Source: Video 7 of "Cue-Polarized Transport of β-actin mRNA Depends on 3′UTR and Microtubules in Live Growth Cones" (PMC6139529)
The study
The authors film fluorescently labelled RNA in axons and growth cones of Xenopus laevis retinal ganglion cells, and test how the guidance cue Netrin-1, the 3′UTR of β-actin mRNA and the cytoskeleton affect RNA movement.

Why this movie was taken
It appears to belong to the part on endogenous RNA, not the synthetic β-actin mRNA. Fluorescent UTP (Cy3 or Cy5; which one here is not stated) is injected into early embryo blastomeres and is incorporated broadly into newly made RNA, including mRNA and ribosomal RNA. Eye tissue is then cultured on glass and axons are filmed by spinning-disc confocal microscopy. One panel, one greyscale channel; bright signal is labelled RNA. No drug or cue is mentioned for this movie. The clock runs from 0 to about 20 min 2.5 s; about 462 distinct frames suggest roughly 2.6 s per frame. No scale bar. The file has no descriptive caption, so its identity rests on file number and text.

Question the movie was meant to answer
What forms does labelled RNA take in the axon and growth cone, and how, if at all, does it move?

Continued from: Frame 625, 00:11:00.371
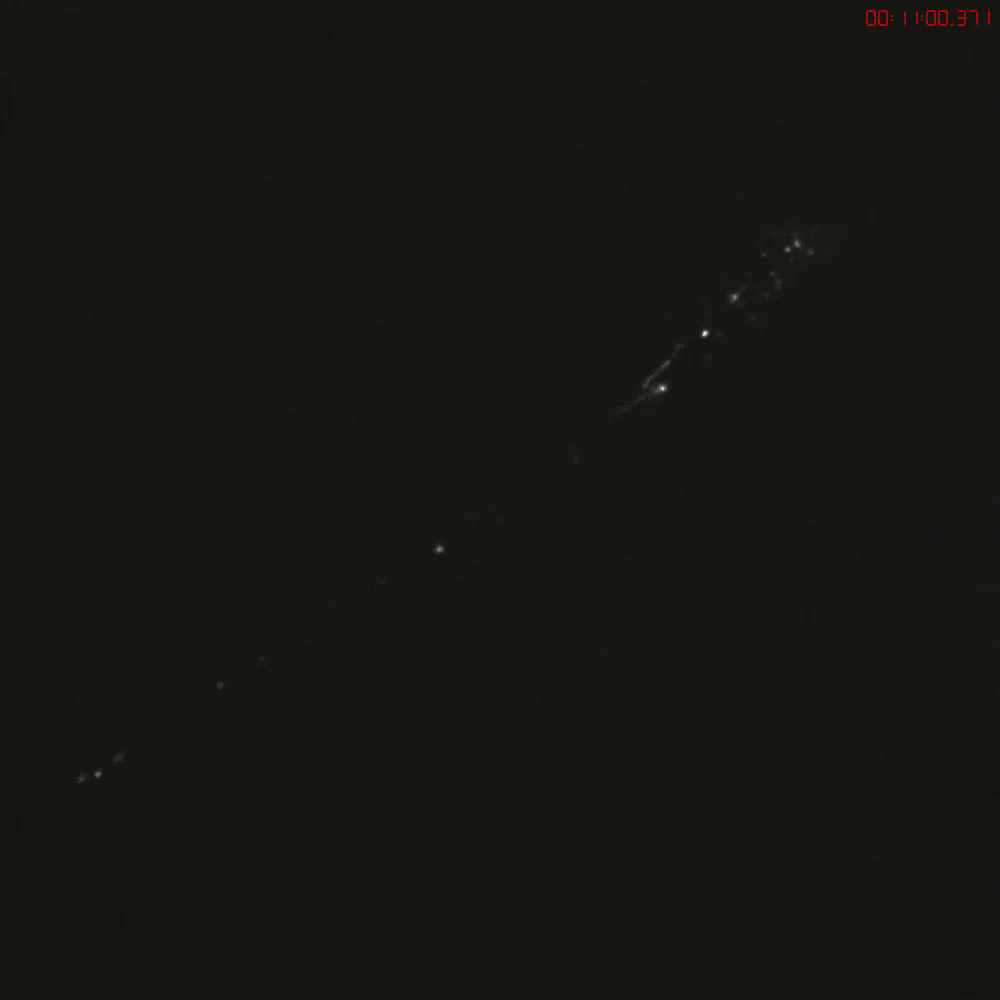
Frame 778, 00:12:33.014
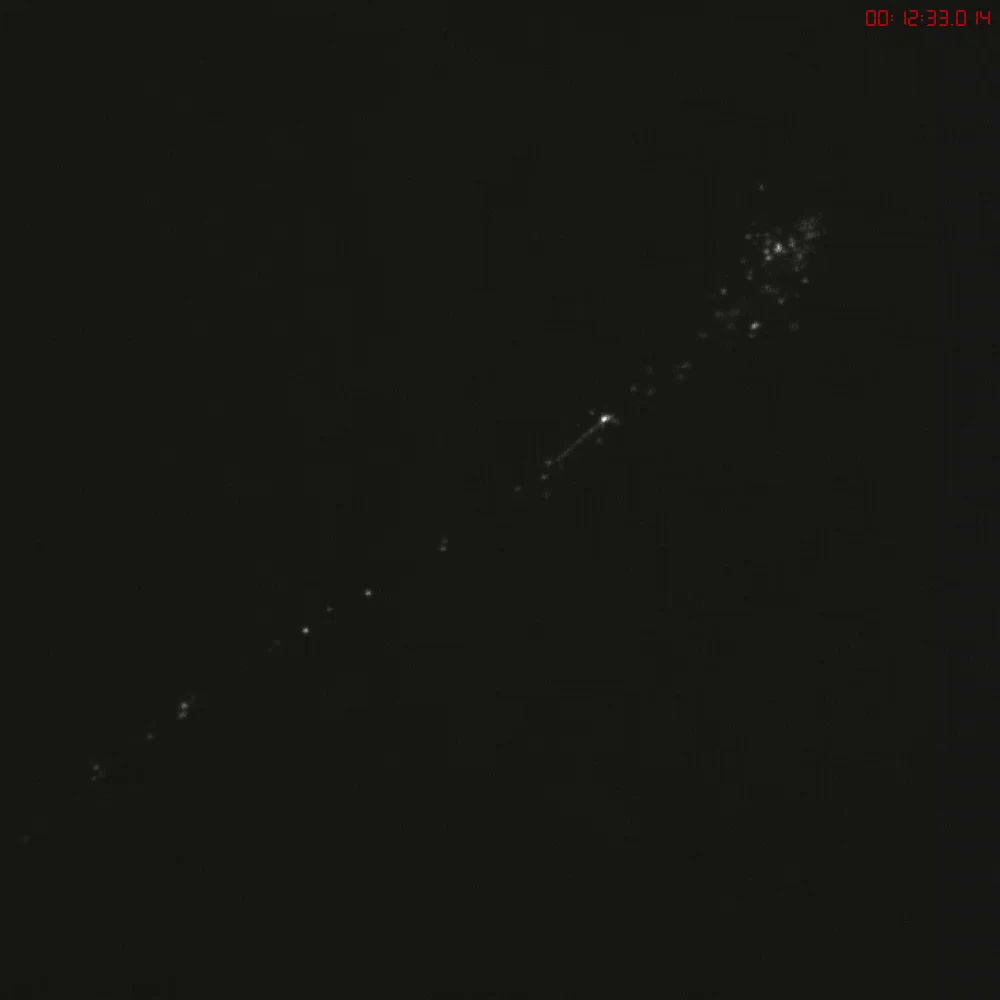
The growth cone still holds its RNA store: dozens of puncta reappear at the tip between 11 min 20 s and 11 min 22 s as shaft puncta also sharpen. So abrupt a return means the sparse tip at 11 min was mostly defocus, not export or bleaching.

Meanwhile the axon sends elongated cargo somaward along most of the visible shaft. A short thread leaves the side of a bright punctum in the distal shaft soon after 11 min 26 s, covers more than a quarter of the shaft between 11 min 31 s and 11 min 46 s, and is probably the dimmer streak near the visible start by about 12 min 10 s, as a tubular carrier pulled by dynein would be. On the way it passes another bright punctum that is only paused: that one had run toward the growth cone until about 11 min 36 s, and from about 11 min 53 s it runs somaward in steps, by more than a third of the shaft by 12 min 33 s. One cargo switching direction fits kinesin and dynein acting on it in turn. The neck's knot-tipped thread holds until about 11 min 46 s, then probably backs up more slowly. Its knot now keeps to the distal end, so here the two seem attached, unlike the earlier independent pair.

Three puncta at the growth cone's base hold for about 47 s before the group breaks up. A lone punctum beside the tip from 12 min 18 s has probably entered a filopodium.

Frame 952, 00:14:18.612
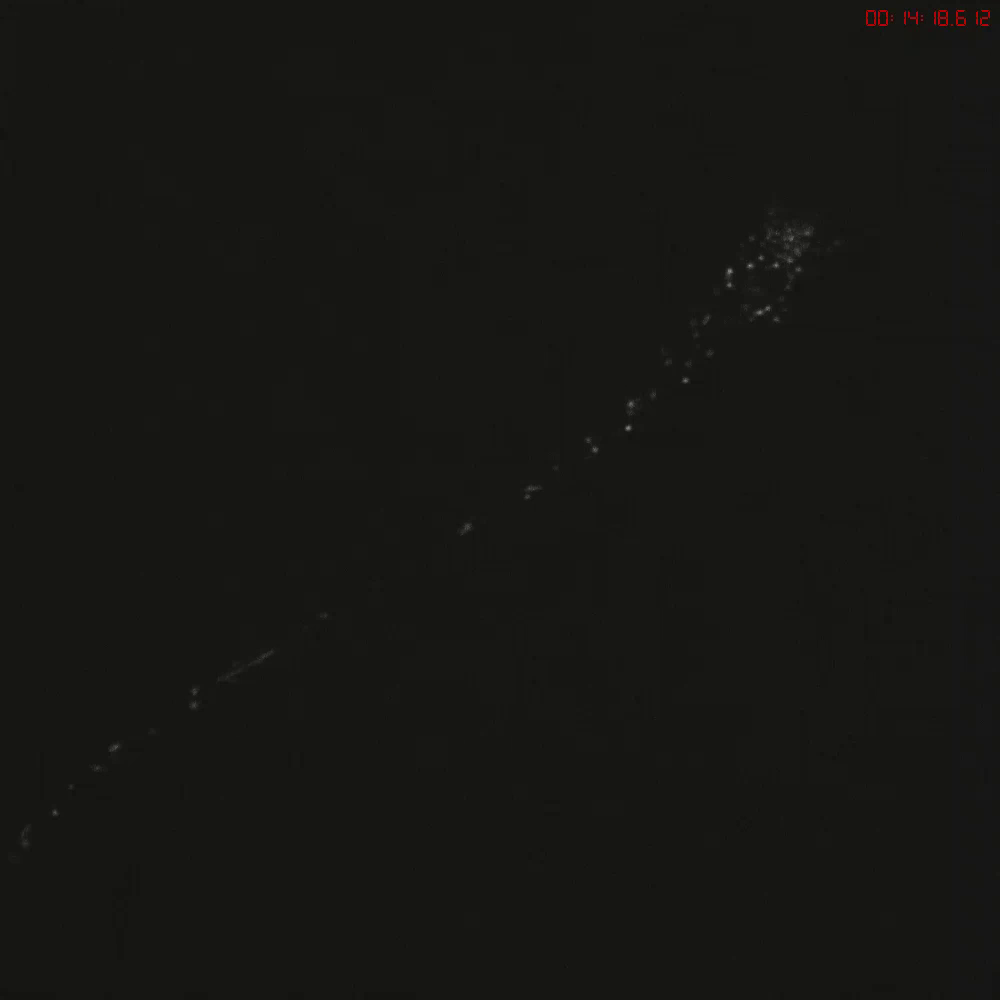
The axon is exporting its neck thread toward the soma, but with a reversal on the way. The thread backs up slowly from 12 min 33 s, faster after about 13 min 31 s, and reaches mid-shaft by about 13 min 50 s. What is probably the same thread then moves back toward the growth cone by roughly a tenth of the visible shaft until about 14 min 1 s, before running somaward by about a quarter of the shaft in the last 17 s, still straight and of similar length. A long run without breaking up again favours RNA on or in a tubular organelle, and the reversal suggests kinesin and dynein competing for it until dynein wins.

The bright knot parts from the thread at about 12 min 57 s and goes the other way, toward the growth cone, to a stop behind its base by about 13 min 13 s. As it leaves, the thread's distal end draws level with a different punctum, which stays put as the thread moves on. The attachment I inferred was therefore temporary or only apparent.

Separate puncta now line the neck and distal shaft behind the thread, perhaps further export, though sharper focus could reveal resident RNA. The tip crowd persists, so losing an elongated carrier has not emptied the growth cone's store.

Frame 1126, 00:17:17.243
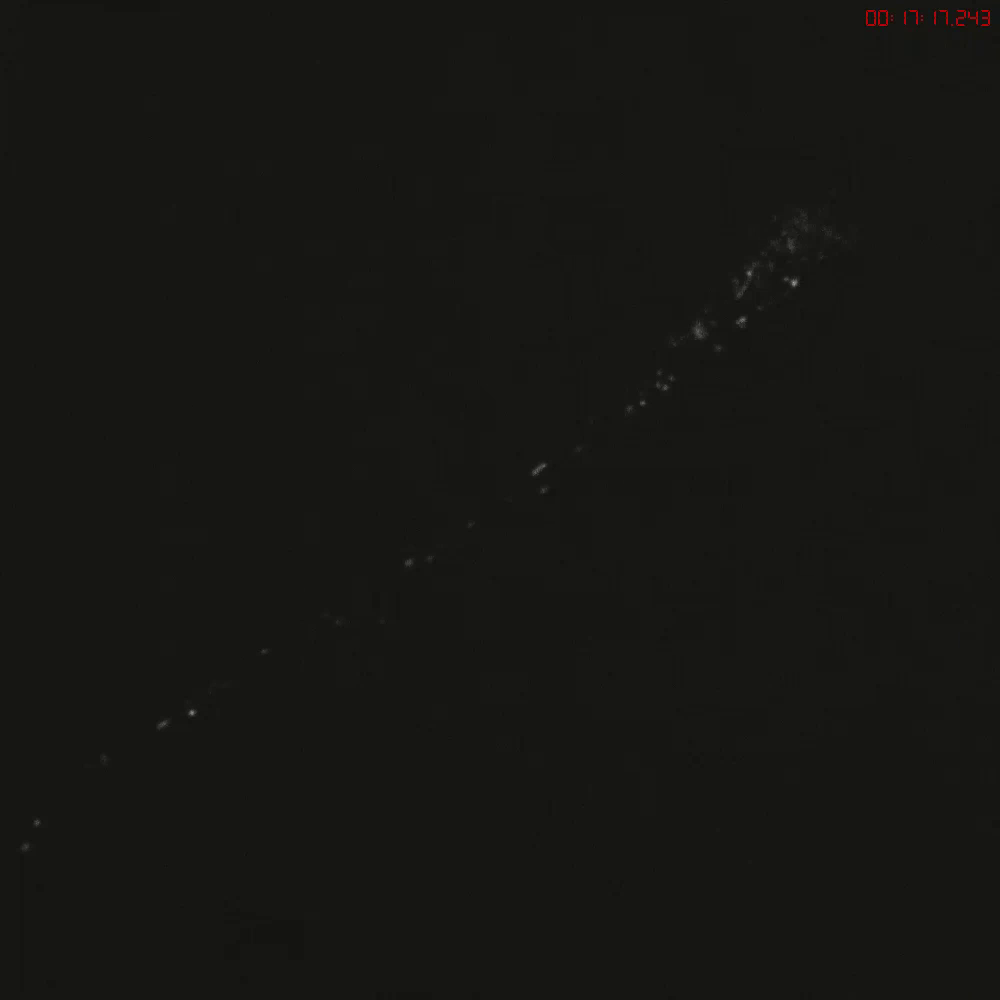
The axon exports one thread and then imports another along nearly its whole visible length. The somaward thread stalls in the proximal half until about 14 min 30 s, then moves on, dimming, and is near the visible start by 14 min 50 s. After a break in the recording, a new thread lies in the proximal shaft at 16 min 24 s and runs straight toward the growth cone, covering more than three-quarters of the visible shaft in about 29 s while puncta beside it stay put. That is far beyond diffusion and fits kinesin pulling a tubular carrier. It slows and curves in the neck by 16 min 53 s. A curved strand deeper in the neck from 16 min 59 s, and the hooked thread with a bright distal end in the growth cone by 17 min 17 s, are probably the same carrier delivered, though I lose it briefly at 17 min 2 s. A short bright rod behind it creeps the same way several times more slowly, so speed differs between carriers on one stretch.

Some stops stay occupied. One neck site holds one or two puncta in every view, and a hazy body at the growth cone's base recurs almost in place from 16 min 6 s to 17 min 17 s. Either the same granules stay tethered there, or passing ones are caught repeatedly.

The tip crowd thins and returns, probably with focus, and its outer limit barely changes, so traffic continues without clear axon advance.

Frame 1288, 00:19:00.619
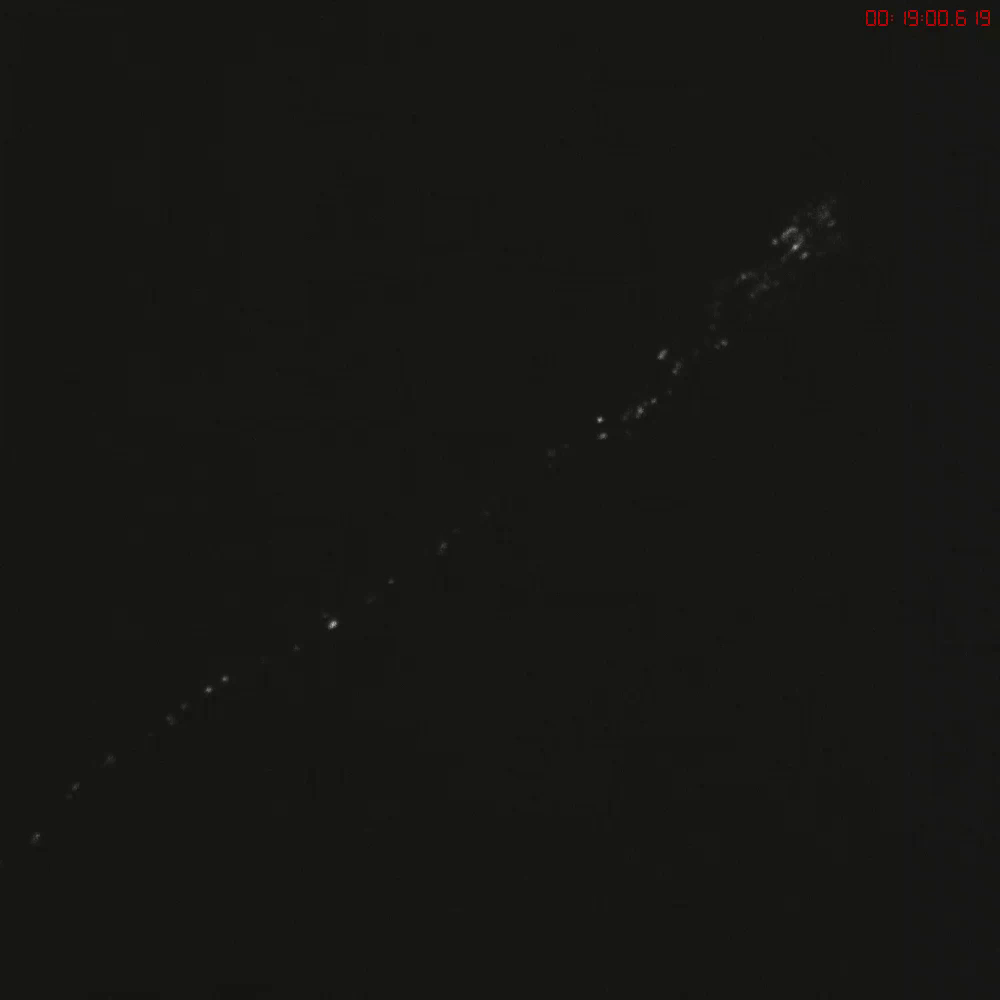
The growth cone keeps its RNA store but reshapes it, while the axon keeps importing. Tip RNA spreads sideways until about 17 min 48 s, then lies in a narrower band along the axon's axis from 18 min 6 s. The cytoplasm or microtubules that carry it may have withdrawn from a side extension, though the change coincides with an abrupt loss of focus at about 17 min 50 s. The outer limit barely advances.

Two very bright bodies travel down the shaft in turn. The first covers about half of the visible shaft between 17 min 17 s and 17 min 35 s, fast and nearly steadily. The second enters at about 18 min 5 s, covers nearly a third of the shaft by 18 min 25 s, and then slows to a near stop just short of mid-shaft by about 18 min 50 s. Kinesin would explain both, with the second losing its engagement or meeting a tether.

The hooked thread is unrecognisable by 17 min 33 s, and the hazy base body resolves into a cluster, so it was probably several defocused bodies. One neck site stays occupied in every view, but as puncta, a rod or a short row, which favours repeated capture over one permanently tethered granule. By 19 min, short elongated bodies, one curved, lie deep in the growth cone; delivery, rearrangement or refocusing could explain them.

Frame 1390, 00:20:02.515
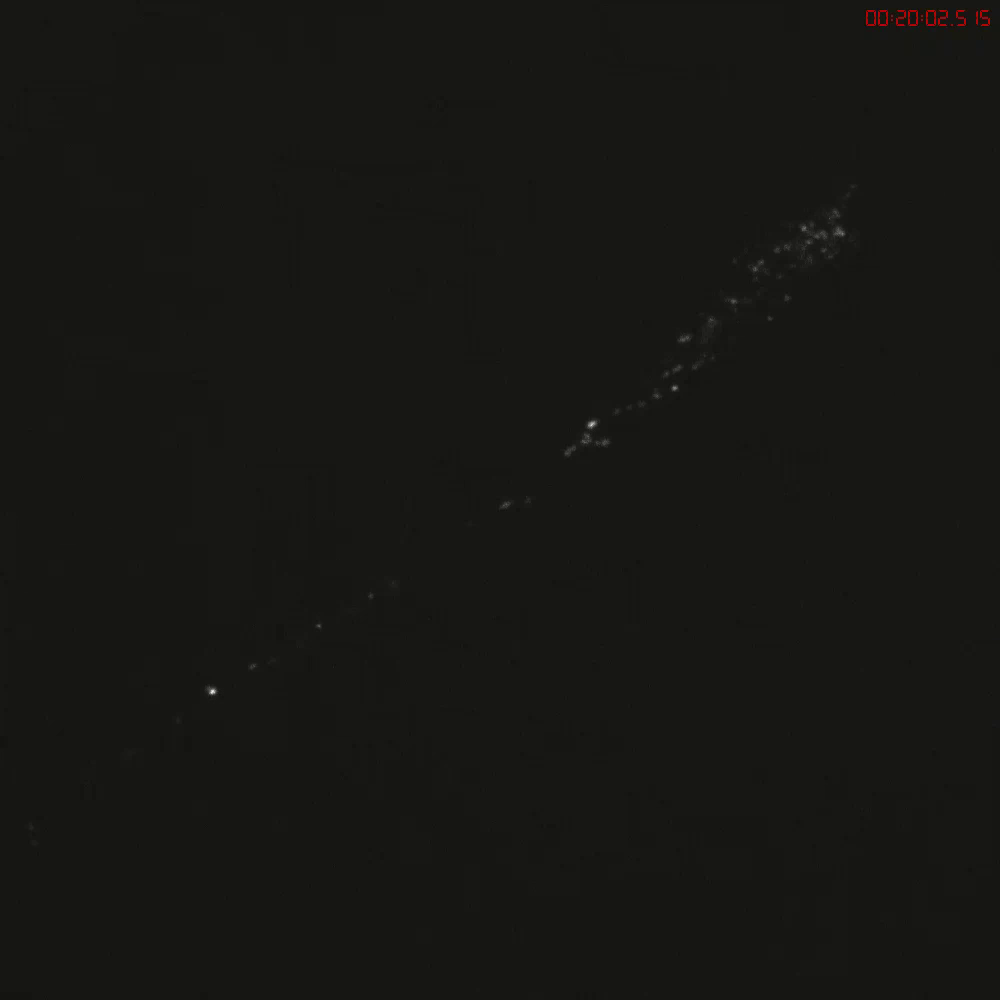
The axon is delivering one conspicuous RNA body over most of a minute, by steps rather than one smooth run. A very bright body, the same one throughout, covers almost two-fifths of the visible shaft toward the growth cone. It barely moves until 19 min 10 s, then alternates longer and shorter advances, slips briefly back toward the soma at about 19 min 20 s, and slows after 19 min 42 s, ending beside a cluster in the neck. Kinesin runs broken by pauses, with dynein engaging once, would explain this, with crowding or tethering slowing it near the neck. Behind it, another bright body enters the proximal shaft at about 19 min 44 s and is probably the one nearly a third of the shaft along by the end.

In the neck, a short curved thread gives way to a thin straight one further in by 19 min 42 s, perhaps one carrier, but only puncta are distinct there afterwards. The curved bodies deep in the growth cone likewise give way to puncta. Faint puncta lie just beyond the tip crowd from 19 min 52 s, probably in a filopodium. After 20 min, the growth cone still retains its RNA store while imports continue.

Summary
A retinal ganglion cell axon carries RNA away from the soma, where most of it is made, and maintains a store in its growth cone, where local translation can use it. In other neurons, kinesin and dynein move RNA granules along microtubules, sometimes on organelles; the runs seen here fit that but don't prove it. At the start, puncta were sparse in the shaft and dense in the growth cone, with a long thread at its neck. The thread slid inward within 29 s, then back from 62 to 69 s. Single bodies ran far toward the tip, one covering more than four-fifths of the visible shaft from 6 min 6 s to 6 min 28 s. At 6 min 51 s an exported thread and an imported rod crossed and kept going. One thread left the neck from 12 min 33 s, reversed briefly near 14 min and neared the visible start by 14 min 50 s; another ran in along most of the shaft from 16 min 24 s to 16 min 53 s. Some puncta stayed put as others passed. The tip looked sparse at 11 min through defocus, but dozens of puncta remained at 20 min, with its outer limit only slightly advanced. Tip signal fell by about half overall, which bleaching or focus could explain.

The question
The movie answers this largely. It clearly shows several forms: single puncta, clumps, short rods and continuous threads (0 s, 6 min 40 s, 11 min). It also shows movement both ways, with long runs, pauses and direction changes in one cargo (1 min 49 s, 11 min 53 s, 14 min). Many bodies, especially in the growth cone, hold or shift only locally. In similar axons most labelled granules were static or oscillating over 2 min, with slow and fast movers each way (PMC6333918), which this mixture resembles. Without a scale bar I can't give absolute speeds, and crowding, focus changes and breaks in the recording prevent moving fractions or a net direction. Nor does this one axon, with one channel, show which RNA species, motors or organelles are involved, or whether every signal is intact RNA.

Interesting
1. Threads slide, bend and straighten while roughly keeping their length, and run most of the visible shaft without breaking up. RNA probably lies in or on tubular organelles, perhaps elongated endosomes. Mitochondria are less likely, since labelled UTP and a mitochondrial marker mark distinct structures in these axons (PMC5563073). I am confident that threads exist and move, but unsure of the carrier; dye in the organelle is an alternative, and in another movie of this study a similar thread later gives way to a string of puncta. Co-imaging late endosomes and mitochondria, with RNase treatment after fixation, would test this.

2. Some shaft and neck sites stay occupied for minutes while other cargo passes and their contents change form, notably in the neck from 16 min 6 s to 19 min. They could be capture sites at microtubule ends or stationary organelles; in frog retinal axons moving granules stop on mitochondria (PMC5563073). Confidence is moderate. Photobleaching one site while imaging microtubules would separate repeated capture from permanent tethering.

3. Faint puncta appear beyond the tip crowd, for example from 1 min 48 s, 2 min 37 s and 19 min 52 s. RNA may enter filopodia, where it could support local protein synthesis during guidance. Confidence is low to moderate without a cell outline; membrane and microtubule markers would show it, and a nascent-protein assay would test translation.

